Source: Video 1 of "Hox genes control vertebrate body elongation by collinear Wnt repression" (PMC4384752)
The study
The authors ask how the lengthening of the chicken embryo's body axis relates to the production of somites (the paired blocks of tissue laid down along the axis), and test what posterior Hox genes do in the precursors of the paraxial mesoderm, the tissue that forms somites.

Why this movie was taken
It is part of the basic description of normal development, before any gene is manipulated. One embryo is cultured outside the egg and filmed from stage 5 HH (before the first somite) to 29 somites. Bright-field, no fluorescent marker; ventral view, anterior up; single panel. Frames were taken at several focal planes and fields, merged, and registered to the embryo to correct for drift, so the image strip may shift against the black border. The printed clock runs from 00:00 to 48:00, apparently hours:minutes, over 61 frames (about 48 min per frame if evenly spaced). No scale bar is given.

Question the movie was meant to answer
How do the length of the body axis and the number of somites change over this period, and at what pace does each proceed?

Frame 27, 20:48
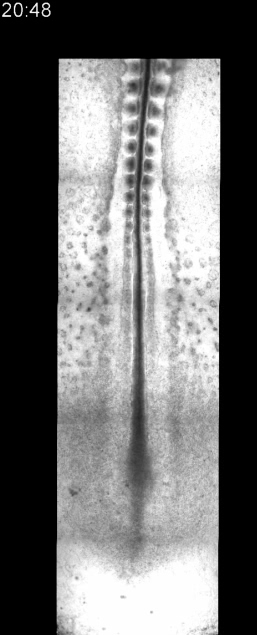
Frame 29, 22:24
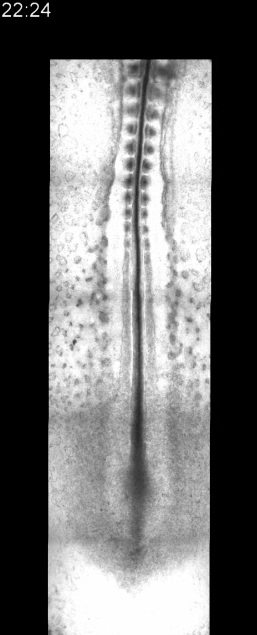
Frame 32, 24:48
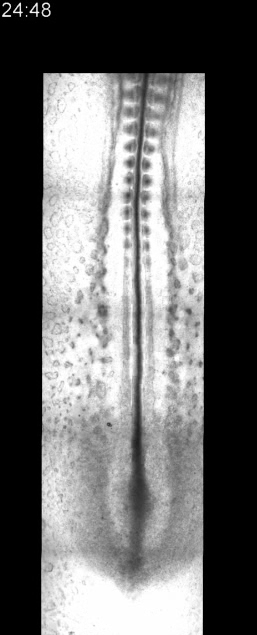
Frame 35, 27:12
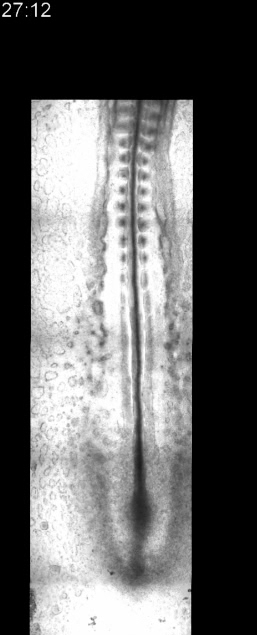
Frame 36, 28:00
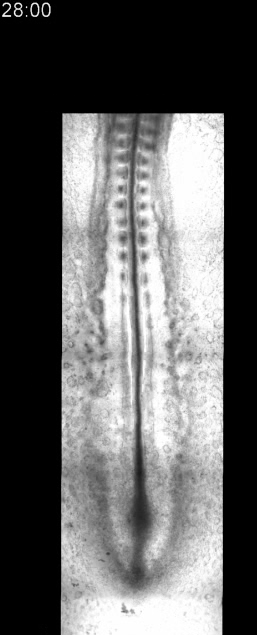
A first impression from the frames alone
Axis elongation falls sharply while segmentation pace holds, well before the tail bud has consolidated. Seen: up to about 22:24 the knot leaves recent somites at nearly one somite length per 48 min. By 25:36-30:24 this is about a third to 0.4 of a length, while clefts still appear about every 90 min. Knot and streak remnant stay separate until after 37:36, so their merger cannot start the slowdown. Known: axis length depends on progenitor supply and tissue spreading, somite number on the clock. Inference: supply or spreading drops at about 15-18 somites by a route that spares the clock. Posterior Hox control of ingression is one candidate, but an unmanipulated bright-field movie cannot test it.

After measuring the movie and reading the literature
Body lengthening slows while somites keep forming
In the one chick embryo filmed for two days, the tail end moves away from the newest body segments 40-67% more slowly from about the 17-segment stage and nearly stops by the mid-twenties, while segments keep forming somewhat more slowly; the source paper itself measures and plots this.

Limits first. This is one embryo without a marker, so no cause can be tested in it. The drop is gradual, not sharp: a straight or curved decline fits better than one step. Segmentation slows somewhat, from about 79 to 102-109 min per somite, although longer somites keep the segmentation front near 0.2 px/min. And Video 2 does not reproduce the timing: its 15-17 and 20-22 somite panels elongate at similar mean rates (2.6 and 2.7 px per 18 min), with slowing inside the 20-22 and 25-27 panels, 2 of 3.

The slowdown itself is there, in 1 of 1 long movie. I straightened the axis and registered young somites and tail-bud knot separately, which cancels stage drift. The knot leaves the somites at 14.9 px per frame in frames 26-29, 5.8 in 32-35 and 1.5 in 41-45. Four window sizes put the frame 32-38 rate at 0.33-0.40 of the earlier one; the darkness-peak tracker says 0.60. Longer-lag registration failed when unrestricted. The reason is that somites repeat: at frames 26-29 a one-somite-off match scores almost as well. Held near the original track, lags 2 and 3 give 0.40 and 0.53, but this is not independent. The pre-drop rate thus leans on somites followed one by one. Onset is near somite 17, give or take one. Knot and streak remnant stay separate through frame 48, so the reader is right that their merger does not start it.

The paper reports this as its first result. Figure 1A plots elongation falling from about 185 to 20 um/h with segmentation not falling; Figure 11 draws a near-straight decline from 10 somites, then a steep fall near 25. Its cause is argued from experiments: Hox9-11 onset between about 10 and 24 somites, slower elongation on overexpression and rescue by activated Wnt signalling. Yet T and Axin2 barely change from 15 to 20 somites, so they do not single out the reader's window. Tenin et al. earlier showed that PSM elongation and segmentation are unequal from HH14.

This embryo slows earlier than the paper's 25-somite wording. Two days of culture or ordinary variation could explain that; the paper's late stages were explanted about two somites before measurement. Nothing new is established. The reader rediscovered the paper's main result.

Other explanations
1. Decline in two-day culture added to normal slowing. Test needed: same stages in freshly explanted embryos; not possible from this movie. For: Video 2's 20-22ss panel and Fig. 1A, from embryos put in culture ~2 somites before measurement, slow later; the somite period lengthens here. Against: somites form to 29 and the curve has the paper's shape. Contributor ~0.35; sole cause ~0.07.
2. Tracking artefact, matching one somite out. For: the wrong match scores nearly as well at frames 26-29. Against: smooth track, individual somites followed, and the knot moves less in the strip too. ~0.04 for the whole effect; it does widen the size of the drop.
3. Registration or tile artefact: drift cancels; other panels slow. ~0.02.
4. Tail-bud merger starts the slowdown: two masses remain through frame 48. ~0.02.
5. Anterior bending from ~frame 38: begins after the first fall. ~0.02.

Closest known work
PMC4384752 (source, opened): nearest; same measure and conclusion, with the cause tested. Differs in placing the abrupt fall at 25 somites after a gradual decline. PMC2836991 (Tenin 2010, passages opened): chick PSM does not elongate at the speed of somite formation from HH14; period 90 min until about HH21; fixed embryos rather than continuous tracking. PMC11025740 (abstract opening only): 90 min at 15-20 somites, 150 min for somites 44-52. Left as new: nothing established; only this embryo's earlier timing.

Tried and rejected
Automatic knot detection failed before frame 27 and at frames 45 and 49. Single abrupt step rejected. Automatic cleft times failed for the last somites (S-V), so the D-V fit was discarded. Unrestricted lag-2 and lag-3 registration failed by one-somite matching (diagnosed); the restricted repeat is not independent of the lag-1 track. Video 2's field-jump step (panel frames 18-19, shift 22 px up) is unusable; a check resolves it only to whole pixels. Tail-bud merger as trigger rejected.

